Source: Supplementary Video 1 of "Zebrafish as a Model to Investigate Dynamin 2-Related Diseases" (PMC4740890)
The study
The authors use zebrafish to study dynamin-2, a membrane-fission GTPase whose human gene DNM2 is mutated in centronuclear myopathy and in a form of Charcot-Marie-Tooth neuropathy. They block the zebrafish gene dnm2a with morpholinos, or inject mutated human DNM2 mRNA, and examine movement, muscle and motor neurons.

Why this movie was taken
It belongs to a set of three touch-evoked response tests at 3 days post fertilization (dpf). This one is the control: an AB-strain zebrafish injected at the 1-2-cell stage with a non-specific standard morpholino (STD-MO); the other two show fish injected with dnm2a morpholinos. In the test a needle gently touches the tail and the reaction is watched. Single panel, transmitted-light view of a whole animal; no fluorescent marker is shown. No clock or scale bar is visible in the frames supplied, and the frame interval is not stated. Many frames are duplicates (about 38 distinct of 87).

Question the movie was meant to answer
How does a control-injected 3 dpf zebrafish move, if at all, when its tail is touched?

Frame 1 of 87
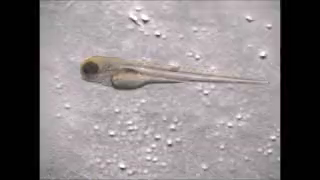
The larva appears to be at rest, its touch-escape circuit not yet visibly engaged: the trunk and tail are straight, with no bend, and no needle is in view. A single frame cannot prove stillness, but no muscle block is holding one side shortened. The body is seen in profile, with a large pigmented eye, a yolk sac narrowing into its extension, and a long tapering tail. It still carries yolk as food, and it probably rests on its side because the swim bladder is not yet inflated, as is usual at 3 dpf.

From other work, touch on the tail excites Rohon-Beard and early dorsal root ganglion neurons in the skin. They drive spinal interneurons and hindbrain reticulospinal cells, including the Mauthner cells. Motor neurons then release acetylcholine onto segmented trunk muscle, where T-tubules carry excitation inward to release calcium. One side contracts while crossed inhibition silences the other, and alternating contractions then propel the fish.

Dynamin-2 cuts membrane necks during endocytosis and is linked to T-tubule upkeep, so its loss could weaken this chain in nerve or muscle. The standard morpholino should leave dnm2a intact, so this fish tests the whole chain from skin to muscle and sets the baseline for the knockdowns.

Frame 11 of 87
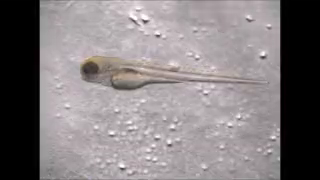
The larva stays at rest: from eye to tail tip its body keeps the same place and straight posture throughout, so the trunk muscle is producing no visible bend or twitch. This supports the earlier reading of rest, now across several moments rather than one.

The quiet is expected. In other work, the spontaneous coiling of the first day has faded by 3 dpf, and larvae mostly lie still between brief swims, with the spinal swimming circuits silent until sensory or descending input excites them. Stillness here therefore says nothing yet about muscle strength, but it provides a quiet baseline against which a touch response can be judged.

The background near the tail dims slightly by the end, possibly because the needle is approaching out of focus. No contact is visible, and the fish shows no reaction, so its skin touch neurons have probably not yet been stimulated.

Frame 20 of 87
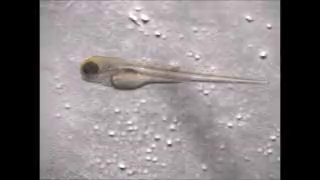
The larva still holds its resting posture, without a twitch or drift, even though the probable needle passes over its head before settling above the trunk. The blurred shadow first sweeps across the trunk, then runs headward until its end lies over the eye region, then comes back tailward, darkening, to lie over the trunk near the yolk extension. This supports the earlier guess about the dimming. It stays far out of focus, so the overlap is not contact.

The pass over the head makes the lack of reaction more telling: neither the shadow near the eye nor any stirred water or air has driven the escape circuit to threshold. In other work, Rohon-Beard endings in the skin fire when the skin is physically deformed, while vision and the lateral line, which senses water flow, are still maturing around 3 dpf. Those senses may be active here without commanding a movement. If the fish bends once the needle reaches it, touch will be the more likely trigger than its approach.

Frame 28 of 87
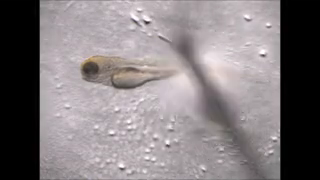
The larva shows no escape yet: its head, eye and yolk sac keep their place while the needle crosses over the trunk, holds there, then sharpens abruptly, probably on entering the water. The fish's stillness under the hovering needle strengthens the earlier view that a looming shadow alone does not bring the escape circuit to threshold.

The trunk now seems to end behind the yolk, but this is probably not a contraction: the water surface, curved around the needle, would bend light and hide the tail, and the background there is distorted too. A small tail bend or skin contact could therefore go unseen.

The head is the better witness. In other work, a Mauthner-driven C-bend shortens the muscle along one side and swings the head within about ten to twenty milliseconds of firing. The unturned head suggests that no such full bend is under way, either because the skin neurons have not been touched or because their signal has not yet produced movement.

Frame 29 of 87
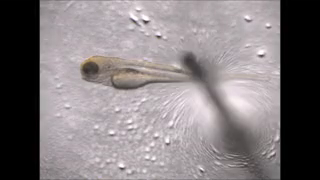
The larva has still not launched an escape: its head, eye and yolk stay in place, and its tail, faintly visible again on the far side of the needle, lies nearly in line with the trunk. This supports the earlier view that the tail had been hidden by the distorted water surface, not pulled in by muscle. With both ends in view, neither side of the trunk shows the strong shortening of a C-bend, although a slight bend under the needle, or one disguised by the bent light, could be missed.

The needle's blunt, dark end has reached just past the fish's back, so it is the blurred shaft behind the end that crosses the trunk, near the end of the yolk extension. It is too blurred to show whether any part presses on the skin. Probably the touch neurons remain below threshold, even as the needle disturbs the water. Contact could also have just occurred, with the signal still crossing the spinal cord and hindbrain; in other work that takes only milliseconds, so the unknown frame interval leaves both possible.

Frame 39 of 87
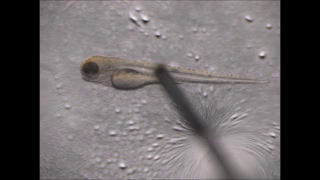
The larva is still at rest, with its escape circuit unfired although the needle has been moved headward, by about 15% of the body length, and deeper. Its head and yolk have not shifted, and the tail, now clear of the distorting water surface, is visible straight to its tip. This confirms that the tail was hidden earlier, not contracted, and that no muscle block along the trunk is holding a bend.

The idea that a touch signal was already in transit at the last note now looks unlikely: moving the needle by hand probably took far longer than the milliseconds that relay needs.

The needle's end has come back from beyond the fish's back to lie over the trunk just behind the bulk of the yolk. It is also sharper, so it is probably nearer the skin, though contact is not shown. In other work, Rohon-Beard endings cover the whole trunk skin [PMC4904276], so a touch here could also trigger escape.

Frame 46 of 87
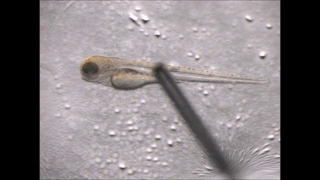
The larva stays at rest with its escape circuit still not visibly engaged, even though the needle is now almost at its body. Head, yolk and tail tip keep their places and the trunk stays straight, so no muscle blocks have shortened on either side.

The needle has been lowered further: more of its shaft is under water and in focus, and its end looks sharper over the same part of the trunk, behind the bulk of the yolk. It is probably close to the skin, but the trunk is neither dented nor pushed aside, so firm contact is not shown. Either the skin has not been touched, or a very light touch has excited too few Rohon-Beard neurons to recruit the escape.

Water stirred by the descending needle has also evoked no swim. In other work, Mauthner cells have a high firing threshold, reinforced by inhibition, which spares the fish escapes from weak disturbances.

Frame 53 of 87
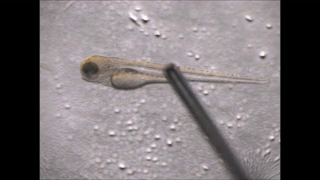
The larva still does not respond: its head, yolk and tail tip keep their places and no muscle block along the trunk has shortened, although the needle has shifted tailward and its end now lies over the trunk near the end of the yolk extension.

The move is informative because the trunk was neither dragged along nor dented. A needle pressing on the skin would probably have pulled on so light a body, so it was more likely hovering just above it than in firm contact. Of the two explanations in the last note, this favours skin that has not yet been touched over a touch too light to recruit the escape, though a faint graze cannot be excluded.

The needle's end and shaft are somewhat sharper, so it is probably still being lowered toward the fish's level. The fish's readiness to escape therefore remains untested, and its stillness is no sign of weak nerve or muscle.

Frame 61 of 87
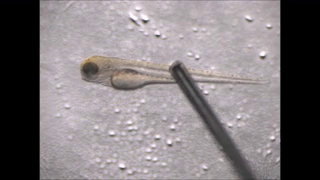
The larva is still at rest, with no escape visible: its head, yolk and tail tip keep their places to within about 0.3% of body length and the trunk stays straight, even though the needle has moved slightly tailward again and its end has come into sharper focus. The intervening frames repeat one picture, so how long the fish tolerated the needle there cannot be told.

The needle's end is now in nearly the same focus as the fish, so any gap between needle and skin is probably very small. The trunk is neither dented nor carried along, which again favours a needle just short of firm contact. A light graze that excited too few Rohon-Beard neurons remains possible.

The move brings the needle closer to the tail, the intended target. In other work, touch to the tail recruits the Mauthner cell with little help from its neighbouring hindbrain homologs, whereas touch to the head recruits them together, and driving Rohon-Beard neurons nearer the head gives a larger first turn [PMC4904276]. The place of contact may therefore shape the escape as well as trigger it.

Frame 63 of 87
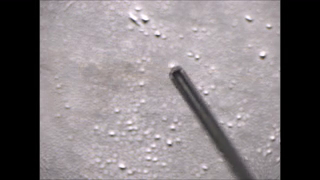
The larva has escaped: from one picture to the next it leaves the field entirely, after lying still through the needle's whole approach. The needle's end has shifted only slightly, toward where the belly was, so the fish was probably not pushed away but swam off with its own trunk muscle. Contact itself is not resolved, but the timing, once the needle had come to nearly the fish's level, favours touch over its shadow or stirred water as the trigger.

The bend and tail beats fell between frames; the faint smear near the former head and yolk may be motion blur or a video remnant. A C-bend is therefore likely but unseen, the direction is unknown, and nothing here shows whether Mauthner cells drove it. In other work on 1.5-day fish, the response to physical contact survives cutting the cord off from the hindbrain, so spinal circuits can produce it too [PMC4904276]. Rapid alternating contractions, powered largely by fast muscle fibres, usually follow.

An exit under its own power implies that this control's motor neurons, motor synapses and muscle calcium release work, the steps that dnm2a loss might weaken. If touch was the trigger, its skin neurons work as well.

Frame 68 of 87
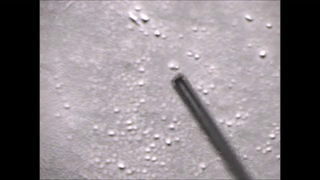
The larva stays out of view, so its escape has relocated it, and was not just a coil on the spot. A single C-bend would mainly turn the fish. Leaving the field entirely probably needed the tail beats that follow, in which spinal circuits alternate contraction between the two sides while motor synapses and muscle calcium release keep pace. Those beats went unseen, so their strength, number and duration cannot be judged.

The smear where the head and yolk had lain holds its place and then fades almost completely without travelling. This favours the video-remnant explanation in the last note over motion blur, so it gives no clue to the swimming direction.

The needle has drawn back slightly, with no fish attached or pushed ahead of it, which fits a larva that left under its own power. In other work, such bouts are brief, so it may already be resting elsewhere.

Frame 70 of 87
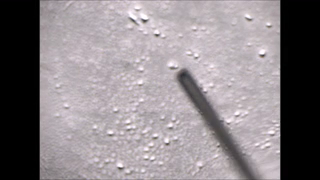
The larva remains out of view, so its escape has carried it away without a visible return. The needle's end shifts a little tailward, back over the place where the trunk had lain, and blurs while the empty dish floor stays in focus. It has therefore probably been raised off the floor, and no larva is revealed where it had been. This strengthens the view that the fish left the area and was not hidden under the tool.

In other work, sensory input triggers the swim, but spinal circuits can sustain the left-right rhythm after the touch has ended, and the bout then stops by itself. Whether this larva is still swimming or already resting cannot be seen.

Without a scale or frame interval, neither speed nor muscle force can be measured. The safer baseline is that this control can swim far enough to leave the field, which requires working motor neurons, motor synapses and trunk muscle.

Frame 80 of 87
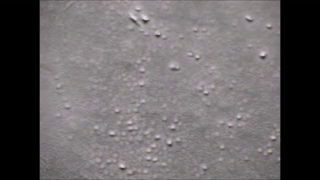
The larva has not come back, and with the needle now gone the whole floor where it lay is exposed and empty. This settles the point left open in the last note: the fish was not hidden under the tool but had left the field. The interval repeats one picture before the needle disappears abruptly, so how long the fish has been away cannot be told. The field also dims, probably from a lighting or exposure change, which says nothing about the fish.

The lack of return fits an escape that relocates the animal. In other work, a larva usually rests after such a bout, as its spinal rhythm ends without continued drive, but this one cannot be seen doing so.

For the dnm2a comparison, this control shows that injection with the standard morpholino did not prevent escape swimming in this one fish. Subtler defects in bend strength, beat rate or endurance would not be detectable here.

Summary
A touch escape runs from skin sensory neurons through spinal and hindbrain cells, including Mauthner cells, to motor neurons and trunk muscle. This chain is known from other work and was not imaged here. The larva lay straight and still through frame 62, with no trunk bend visible; these frames hold only about 15 clearly different pictures, so brief twitches could be missed. Its escape circuit produced no visible movement as the needle's shadow entered (from frame 7) and passed over the head (frame 16), as the needle crossed the trunk and probably entered the water (frame 28), or as it was lowered and moved over the trunk (frames 29 to 62); the apparent tail loss at frame 28 was optical. Between frames 62 and 63, with the needle nearly at the fish's level, the larva left the field, probably under its own muscle power. It was still absent at frame 80, when the needle was gone and the floor lay empty. The bend and tail beats were not captured. Pictures are repeated and the frame interval is unknown, so no duration or speed can be given.

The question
The movie answers this partly. The control larva probably responds to the stimulus by swimming out of the field: it is at rest at frame 62, absent at 63, and still absent at 80. If it left head-first along its resting axis, it travelled at least about 1.2 body lengths, but its direction is unknown. The timing favours touch as the trigger, though contact is not resolved, and the needle was over the trunk near the end of the yolk extension, not clearly at the tail. Bend angle, beat rate and speed cannot be measured. The two dnm2a-morpholino fish of this set also leave the field at times, after longer needle handling, and come back into view. Leaving the field is therefore not by itself what separates control from knockdown. One fish shows that escape is possible after the standard morpholino, not how reliable it is.

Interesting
First, the larva ignored a shadow, even over its head, and probable water disturbance, then left once the needle was nearly at its level. Its escape threshold may favour direct touch, or it may have responded by chance. Confidence is moderate to low. High-speed video of sham approaches and force-calibrated touches, with lateral-line hair cells ablated in some fish, would test this.

Second, the eye is dark but the body is pale, with only small dark dots along the trunk (frame 46). Melanosomes may be gathered at the centres of the melanophores, as in adaptation to a bright background; blur or low resolution could also hide pigment. Confidence is low. Sharper images of siblings kept on dark and light backgrounds would help.

Third, the larva rests in profile, apparently on its side, yet escapes; the knockdown fish of this set also begin in profile. Resting balance may therefore lag behind swimming ability at this age, probably because the swim bladder is uninflated. Confidence is moderate for the posture and low for the cause. Tracking posture before, during and after escape, across swim-bladder inflation, would test it.

